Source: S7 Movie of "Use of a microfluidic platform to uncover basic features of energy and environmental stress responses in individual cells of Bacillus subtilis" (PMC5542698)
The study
The authors grow Bacillus subtilis in a microfluidic device under constant medium flow, switch to medium containing a stressor, and follow single-cell lineages for many generations to characterise activation of the general stress-response sigma factor σB.

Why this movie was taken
It is one of a set in which cells meet different ethanol concentrations, an environmental stress. The strain (MTC1801, labelled "Wild-type") has all four RsbR stress-sensing paralogs; it is immotile (hag A233V) and lacks the blue-light sensor YtvA. Grey-scale images are from the GFP channel and show PrsbV-mNeonGreen, a reporter of σB activity (brighter means more reporter). Representative lineages sit in parallel vertical side channels, mother cells toward the bottom, feeding/waste channel toward the top. Cells first grow in stressor-free medium; the label "+1% ethanol" appears when ethanol is introduced, and ethanol then stays in the flow. Frames are 10 min apart; the clock is hours:minutes, 00:00 to 25:40. About 37°C. No scale bar is given.

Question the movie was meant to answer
Does reporter fluorescence in these cells change after 1% ethanol is added, and if so how, when and in which cells?

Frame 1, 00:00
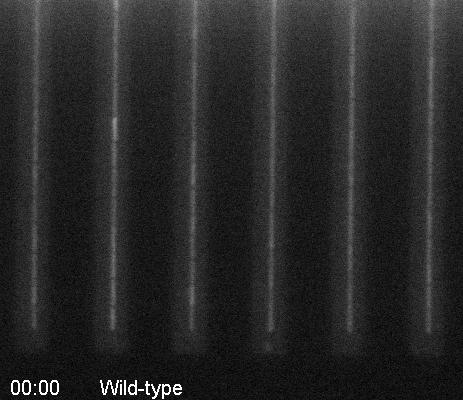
Six lineages of *B. subtilis* are growing end to end in single file, each founded by a mother cell at the closed end of its channel. As cells grow and divide, they push their descendants toward the flowing medium.

In these cells, σB is normally held inactive by the anti-sigma factor RsbW. From other work, the RsbR paralogs and RsbS form large stressosome complexes that hold the kinase RsbT. Environmental stress releases RsbT, which activates the phosphatase RsbU. RsbU dephosphorylates RsbV, which then captures RsbW and frees σB. σB transcribes its own operon from the rsbV promoter, so PrsbV-mNeonGreen reports σB activity. mNeonGreen is probably stable and lost mainly by growth dilution, so brightness will lag promoter shut-off. Ethanol will test how this pathway responds, cell by cell, when a mild stress arrives and persists.

The cells are now unstressed, and σB is largely off: every lineage is uniformly dim, including the mother cells. The faint signal could be basal promoter activity, autofluorescence or both. One cell midway along the second lineage is modestly brighter than its neighbours, probably from a sporadic burst of σB activity, or reporter inherited from one. A single frame cannot show growth or say which.

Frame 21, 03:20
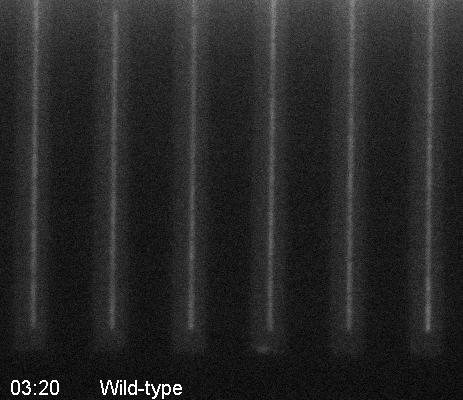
ΣB stays low in most cells through more than three hours of stressor-free growth, but it is not silent: several lineages carry modest bright stretches that travel outward. The third lineage has one close to its closed end at 00:20 that reaches mid-file by about 01:00. The sixth brightens at its innermost end near 01:10; by 01:30 this has become a long stretch, and by 02:00 it has moved far outward. The fourth shows another from 02:20 to 03:00. Each stays less than about twice its file's typical level, yet it lengthens and moves outward over several frames, as cells sharing inherited reporter should. These are probably spontaneous σB pulses, when a little σB escapes RsbW and the promoter then shuts off.

The brighter cell in the second lineage leaves in the same way, within half an hour. The cells behind any given cell all expand, so its distance from the closed end grows by about a third every ten minutes. That implies a doubling time near 24 min, and a mid-file cell is carried out in about one doubling.

By 03:20 all six lineages are dim again, with no lasting rise in PrsbV-mNeonGreen. RsbW is therefore probably holding most σB inactive. This low level, with sporadic modest pulses, is the baseline for judging ethanol; single pulses alone will not show a response.

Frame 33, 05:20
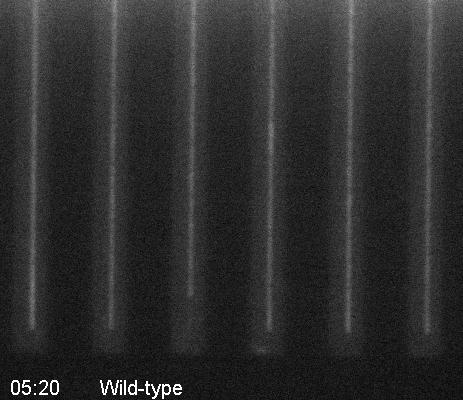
ΣB is still mostly off and ethanol has not yet arrived, but the fourth lineage fires in what looks like a spontaneous pulse. Its mother-cell end rises from 03:50, is brightest around 04:10, and spreads over a longer, segmented stretch that stays bright through 04:40. The lengthening and segmentation fit a reporter-filled cell growing and dividing. The promoter probably fired briefly, as if a little σB escaped RsbW. The other mother cells do not follow, apart from a weaker brightening in the third lineage, which argues against a shared change in the medium. A second, fainter stretch midway along the same fourth lineage moves outward between 04:10 and 04:30.

The mother-end signal does not fade as dilution alone predicts. Its outer half drops to baseline between 04:40 and 04:50 and its inner half between 04:50 and 05:00, whereas one 24-min doubling would only halve a stable reporter. The cells may have leaked reporter or been displaced; I see neither.

In the third lineage, the file now stops short of the closed end. The mother cell may have slid outward or lysed; fluorescence alone cannot say. The second lineage had a smaller gap at 04:20 that refilled by 04:40, so such gaps can be temporary.

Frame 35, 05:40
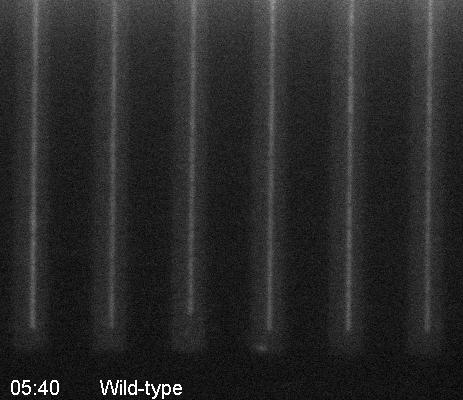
Growth is carrying a reporter-bright cell or sister cells of the fourth lineage out of the channel, while σB stays mostly off elsewhere. I can now follow the faint bright stretch from 05:20: by 05:30 it is longer and much farther out, with a sharp inner border against dimmer neighbours, and by 05:40 only a trace remains near the open end. Its distance from the closed end grows by about a third in ten minutes, which suggests a doubling time of roughly 25 min. This directly supports outward pushing as the way bright cells disappear. Projected back at that rate, these cells lay just beyond the outer edge of the mother-end pulse at 04:40, so they are more likely its neighbours than its descendants.

The third lineage is refilling its gap, as its innermost cell end has moved about halfway back toward the closed end. Cells growing or sliding into the space would explain this, and it does not rule out an earlier lysis. A faint bright stretch in the fifth lineage is too weak to call a pulse. Ethanol is still absent.

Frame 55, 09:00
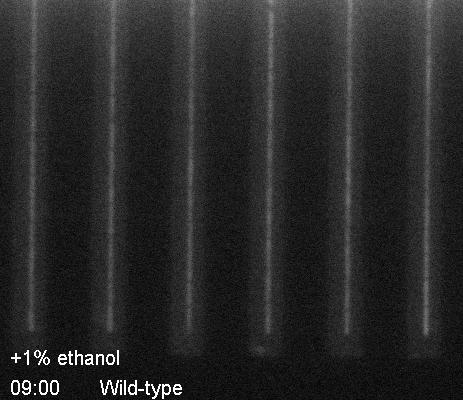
Ethanol has just entered the flow, but no lineage has switched σB on in response: at 09:00 reporter in all six files is still at its pre-stress level. The label is absent at 08:50, so exposure is ten minutes at most. Ethanol should diffuse down these short channels and cross membranes within seconds to minutes, though medium exchange upstream may add delay. RsbT release could already have begun, because transcription, translation and mNeonGreen maturation must follow before a promoter response shows. This frame cannot separate that lag from a weak response to 1%. The sixth lineage's inner cells are modestly bright, but they were so by 08:40, before the label, so ethanol need not be the cause.

Before the switch, σB activity stayed low and growth steady, with a doubling time near 24 min. A modestly brighter cell midway along the second lineage at 06:10 was gone by 06:50, and a faint stretch in the fourth moved outward through 08:30, consistent with isolated pulses carried away by growth. The third lineage had refilled its gap by 06:10. The fifth opened a mid-file gap at 07:30–07:40, then a gap at the closed end at 07:50 that closed by 08:10, so its innermost cell may not be the original mother.

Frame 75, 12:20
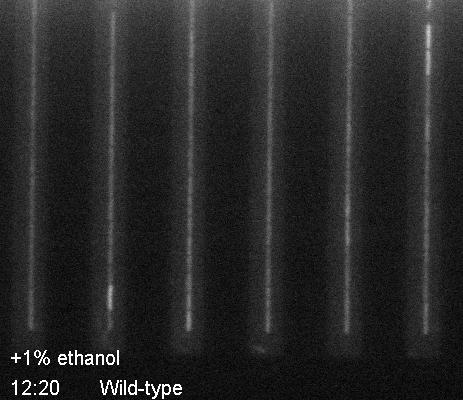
ΣB is now firing in scattered cells under 1% ethanol, while most cells remain close to baseline. The first strong pulse comes early. In the first lineage, a mid-file cell that does not stand out at 09:30 is bright at 09:40 and brighter at 09:50, then reaches the open end at 10:00. By 10:40 other cells have fired at the inner end of the second lineage and midway along the fourth and sixth, and these fade or leave by about 11:10. At 11:50 the sixth lineage carries a bright stretch that becomes a brighter, segmented group near its open end by 12:20. In the second lineage, one cell now fires strongly just outside a dim innermost cell, while the third lineage's innermost cell is modestly bright.

The early timing is suggestive: in the same study's 2% ethanol movie, every lineage brightens together from about 09:40 and peaks near 10:10. Here there is no such surge, only a shared rise of some 15–20% that begins after 10:00 and persists. It could be a weak σB response, but growth has also slowed slightly, to a doubling time near 27 min, so less dilution may contribute.

Neighbours share almost the same ethanol, so chance differences in RsbU activation or the RsbW–σB balance probably decide who fires. The brightest cells now exceed any seen before ethanol.

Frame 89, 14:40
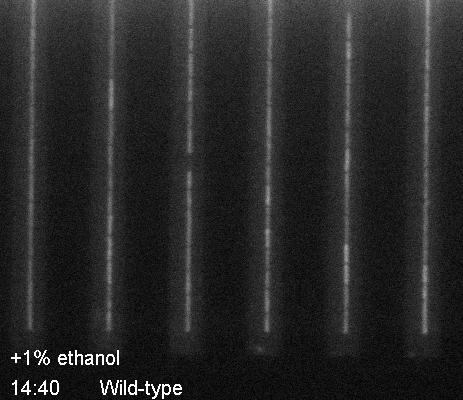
Individual cells are firing σB and then returning to low activity while ethanol remains, and beneath these pulses the reporter level of every lineage is creeping up. The second lineage shows one full pulse. Its bright cell brightens further to 12:30 and becomes a longer, segmented group by 12:40 with little dimming, so reporter was probably still being made or maturing. By 13:10 the stretch is about twice as long again and much fainter, and by 13:50 it is indistinct. This fits promoter shut-off followed by growth dilution, probably as RsbW recaptures σB. The dim innermost cell never joins in.

By 14:40 typical cells are about 40% brighter than before ethanol. All six lineages share this, the first joining last, after 13:30. It could be low-level σB activity in most cells. But the doubling time is now near 29 min, against 24 min before ethanol, so a constant basal supply of stable reporter is also diluted more slowly; that would account for about half of the rise. Sharper focus may add a little.

Modest stretches stand out above this level in the second, fourth, fifth and sixth lineages by 14:40, none matching the 12:20 pulses. The third lineage breaks at 14:10, from sliding or a lysed cell, and its inner cells largely close the gap by 14:40.

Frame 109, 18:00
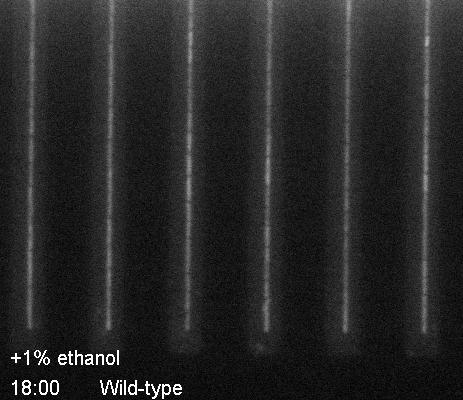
About nine hours into constant 1% ethanol, σB still fires in isolated pulses, on top of a shared reporter level now about half again as high as before ethanol. That level has been nearly flat since 15:00, and doubling takes about 31 min, so slower dilution probably explains part of it.

Growth keeps carrying reporter outward. The fifth lineage's bright group from 14:40 is, by 15:10, nearly twice as long, fainter and about twice as far from the closed end. A stretch in the third lineage moves out similarly between 15:50 and 16:20. Others cross the first, fifth and sixth lineages around 17:30; one compact spot in the sixth barely lengthens on its way out, perhaps because that cell had stopped growing.

The strongest pulse is in the third lineage's innermost cell. Its reporter climbs steadily from 17:00 to 17:30, yet the cell does not lengthen, although half an hour is nearly a doubling time. Arrested growth would itself help concentrate the reporter. Between 17:30 and 17:40 most of the signal vanishes in place, and it sinks a little further by 18:00. Dilution in ten minutes cannot do this, and no bright cell appears farther out. The cell has probably lost its envelope integrity and leaked reporter, so this firing may have been the response of a failing cell.

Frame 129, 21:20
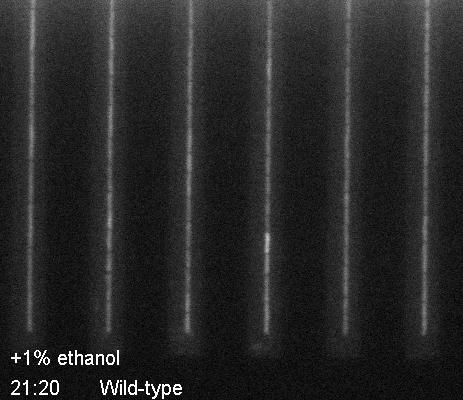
ΣB is still firing cell by cell after about twelve hours in ethanol, and the second lineage now gives the clearest view of a pulse at the closed end. Its innermost cell, unremarkable at 18:00, is bright by 18:30. By 19:10 that cell has become a segmented group about 2.5 times as long and dimmer, and by 20:10 it has faded into the file. This fits a brief promoter burst, then shut-off and sharing of reporter among descendants. A bent, brighter innermost cell at 19:40 could mark renewed firing or slower dilution.

The third lineage's failed innermost cell ends very differently. It stays in place, dimming below its neighbours, a faint ghost by 18:30 and gone by 18:40, leaving the file one cell length short. The empty space is in the very spot where the cell fired at 17:30, so that cell almost certainly lysed. Its neighbours refill the space only by about 20:00.

A break in the fourth lineage nearly doubles its distance from the closed end between 19:10 and 19:40, so growth continues with a doubling time slightly above 30 min. That lineage fires midway along at 20:00–20:10 and more strongly at 21:20, when modestly bright cells lie behind the brightest one, probably relatives. The shared reporter level remains raised in all six files.

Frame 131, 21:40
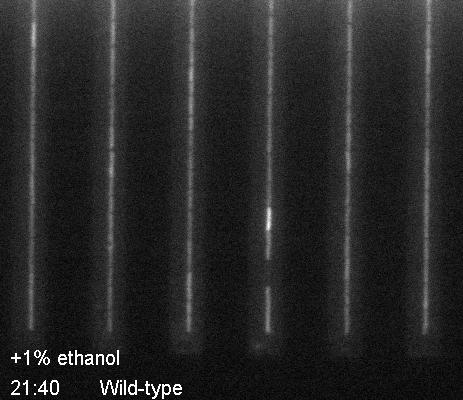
ΣB is still rising in the fourth lineage's brightest cell. Its PrsbV-mNeonGreen climbs from 21:20 to 21:40, so reporter is still being made or maturing faster than growth dilutes it. The cell lengthens only about a tenth in 20 minutes, much less than a 30-min doubling predicts. Slow growth may therefore help concentrate the reporter, though cause and effect are unclear.

Behind it, a gap about one cell long opens between 21:30 and 21:40. Sliding alone would have preserved the total length of fluorescent cells there, but it falls by about a fifth. A cell has therefore probably lysed and lost its reporter. The brightest cell survives, so firing σB strongly was not what marked the lost cell.

The third lineage's innermost group brightens modestly while extending by roughly half, consistent with new σB activity during normal growth. In the first lineage, a modestly bright stretch is pushed outward by about a fifth in ten minutes. Most other cells remain near baseline.

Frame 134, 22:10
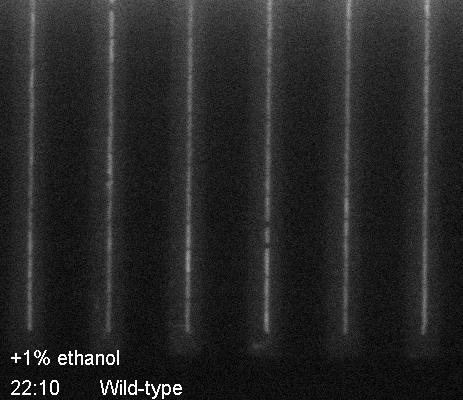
The fourth lineage's most strongly firing cell probably dies in this interval. Its PrsbV-mNeonGreen is still bright at 21:50 and the cell has barely lengthened, but by 22:00 most of the signal is confined to a short spot near its inner end. By 22:10 the bright signal is gone, leaving dim fragments separated by small gaps. Growth dilution would take more than 30 min to halve a stable reporter, and outward pushing could not clear the cell from mid-file in 10 minutes. Lysis with leakage of cytoplasmic protein fits best.

This repeats the third lineage's innermost cell at 17:00–17:40: reporter climbs, the cell stops lengthening, then the signal collapses within one or two frames. Strong firing may therefore accompany death in some cells, though σB could be responding to failing energy or envelope damage rather than causing it, and an arrested cell concentrates reporter simply because it no longer dilutes it.

The earlier gap behind the cell closed by 21:50, as inner cells grew outward and the bright cell slid inward.

In the third lineage, a modest pulse persists: by 22:10 one cell is somewhat brighter while being pushed outward at near-normal speed. Most other cells stay close to the shared level, which steps down slightly in all six files at 22:00, probably a focus change.

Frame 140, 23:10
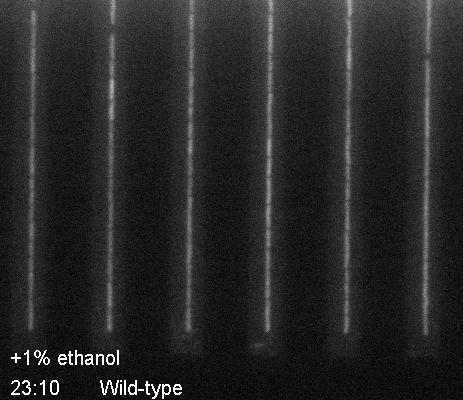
ΣB fires strongly in one second-lineage cell that keeps growing. This cell stands out modestly by 22:30, midway along the file; its PrsbV-mNeonGreen climbs, relative to its own file, until about 23:00 and stays high through 23:10 as the stretch nearly doubles in length and becomes segmented. Holding brightness during growth requires new reporter synthesis or maturation, so the two or more cells are probably sisters sharing a pulse that had not yet been diluted. Unlike the fourth-lineage cell that probably lysed, this one shows that strong σB activity is compatible with growth and division.

Its distance from the closed end implies a doubling time near 45 min, against roughly 30 min at 16:00, and all six files have slowed. Just outside it, a cell buckles sideways at 22:30 and straightens by 22:40, probably from crowding.

The third lineage's pulse lengthens and fades by 22:30, as dilution predicts. The fourth closes its gaps by 22:20, and its inner cells give rise to a long, modestly bright stretch. All files brighten by about a sixth in the single step to 22:50, faster than so slow-growing a population should respond in unison, so sharper focus probably contributes. Even so, typical cells have stayed well above their pre-ethanol level for hours.

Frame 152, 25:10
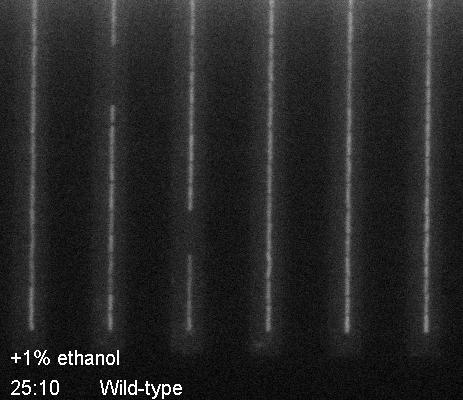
After about 16 hours in ethanol, pulses are rare and no strong new one appears, but typical cells remain more than half again as bright as before ethanol. The doubling time is now about 42 min, against 24 min before ethanol. A steady, low supply of stable reporter would accumulate nearly this much just because growth dilutes it less, so the raised level need not mean that RsbW has lost control.

The second lineage's strongly firing cells are still bright at 23:30, when they have nearly reached the open end, and are gone by 23:40, carried out before I could watch dilution. The fourth lineage's long bright stretch also moves outward and fades into a nearly uniform file by 24:50.

The first lineage's innermost cells hardly lengthen from 24:10 to 25:10 while their reporter climbs to about 1.4 times their neighbours'. Arrest at the closed end would concentrate reporter in place, with or without extra σB activity. These cells stay intact here. A modest innermost stretch in the second lineage may be a weak pulse or inherited reporter.

The second lineage breaks midway at 25:00, leaving one isolated cell, and lies open nearer its open end at 25:10; the third breaks nearer its closed end by 25:10. Outer cells could have slid or cells lysed. None of these sites held a strongly bright cell at 24:50.

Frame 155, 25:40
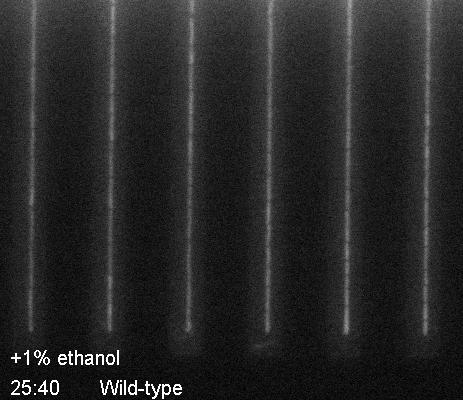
ΣB pulses stay quiet as the movie ends, nearly 17 hours into 1% ethanol, while growth rebuilds the broken files. The second lineage's inner cells lengthen by about a third between 25:10 and 25:30, then reach the open end by 25:40. The cells beyond them leave by 25:20, before this advancing tip reaches where they sat, so they probably slid out. In the third lineage, inner cells extend outward while outer cells move inward, closing the gap by 25:30. Both inner groups imply a doubling time near 50 min, about twice the pre-ethanol value, so prolonged ethanol has a clear growth cost in this device or comes with one.

All six files dim by about 15% in one step at 25:20 and then stay level. Promoter shut-off would give a continuing decline, so a focus change is more likely. Even after this step, typical cells remain about 40% brighter than before ethanol.

The second lineage's innermost bright stretch lengthens without clearly brightening, giving no evidence of a strong new pulse. Across the movie, ethanol brings scattered, often transient σB pulses, including in innermost cells, and a slow shared rise in reporter, but no sharp synchronous surge. RsbW probably regains control in most pulsing cells that survive; slower dilution can explain much of the shared rise.

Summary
*B. subtilis* cells grow in single file, and growth pushes descendants outward past the founding cell. From other work, stressosomes release RsbT under stress, RsbT activates RsbU, and dephosphorylated RsbV frees σB from RsbW (PMC7522486). PrsbV-mNeonGreen reports the outcome, with a lag because growth must dilute old reporter. Before ethanol, most cells keep σB low, with modest sporadic pulses in several lineages (third and sixth, 00:20–02:00; fourth, 04:00–04:50). Ethanol appears in the 09:00 frame. Two things follow. Scattered cells fire: first lineage at 09:40–10:00, second and sixth at 12:20, third at 17:00–17:30, second at 18:30, fourth at 21:20–21:50, second at 22:30–23:30. Meanwhile reporter in typical cells of all six lineages creeps up, from about 10:20 to half again its earlier level by 15:00 and about 1.7-fold by 23:30. Some pulses fade as cells grow and divide, which fits promoter shut-off and dilution; others leave view or vanish abruptly, probably by lysis. Doubling time lengthens steadily, from about 24 min before ethanol through 31 min at 15:00–19:00 to over 40 min late.

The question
Yes, fluorescence changes, in two ways. A minority of cells pulse, irregularly, from 40 min after the label (09:40) until 23:30, both at closed ends (17:30, 18:30) and midway along files (09:50, 21:40, 22:50); the clearest fade within about an hour while neighbours stay dim. And all lineages gain reporter slowly and lastingly. There is no synchronous surge like that of the study's 2% ethanol movie, where all lineages peak near 10:10; published wild-type responses to 2% ethanol are likewise synchronous and transient (PMC9765535). The share of each file standing well above its own median is no larger than in the first three hours before ethanol, but pulses that more than double it are almost confined to ethanol. Pulse strength therefore probably rises; a higher pulse rate is unproven with six files. Small shared steps (22:00, 22:50, 25:20) look like focus changes.

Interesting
1. The shared rise may owe more to slower growth than to σB. In the study's Δ*rsbU* movie (2% ethanol), which should lack the stressosome output, reporter also rises about 1.5-fold as doubling slows, without strong pulses; in the ethanol-free DMSO movie neither clearly changes. The 2% wild-type lineages slow and brighten slightly even before ethanol, so device conditions matter too. I am fairly confident that dilution contributes, not of how much. Test with a constitutive stable reporter and a *sigB* mutant.

2. Two of the strongest firing cells stop lengthening and then lose their reporter within 10–20 min (third lineage, 17:30–17:40; fourth, 21:50–22:10). The first leaves a ghost, then an empty space. Lysis is likely, the causal order unknown: σB may answer envelope damage or failing energy, and arrest itself concentrates reporter. Test with phase contrast, a membrane-integrity dye, and *sigB* and *rsbP* (energy-branch) mutants.

3. The second lineage's cell stays bright while growing and dividing (22:30–23:10), so strong σB activity need not stop growth. I am fairly sure of this for that cell. Whether its sisters inherited reporter or both kept firing would need a short-lived reporter and a segmentation marker.

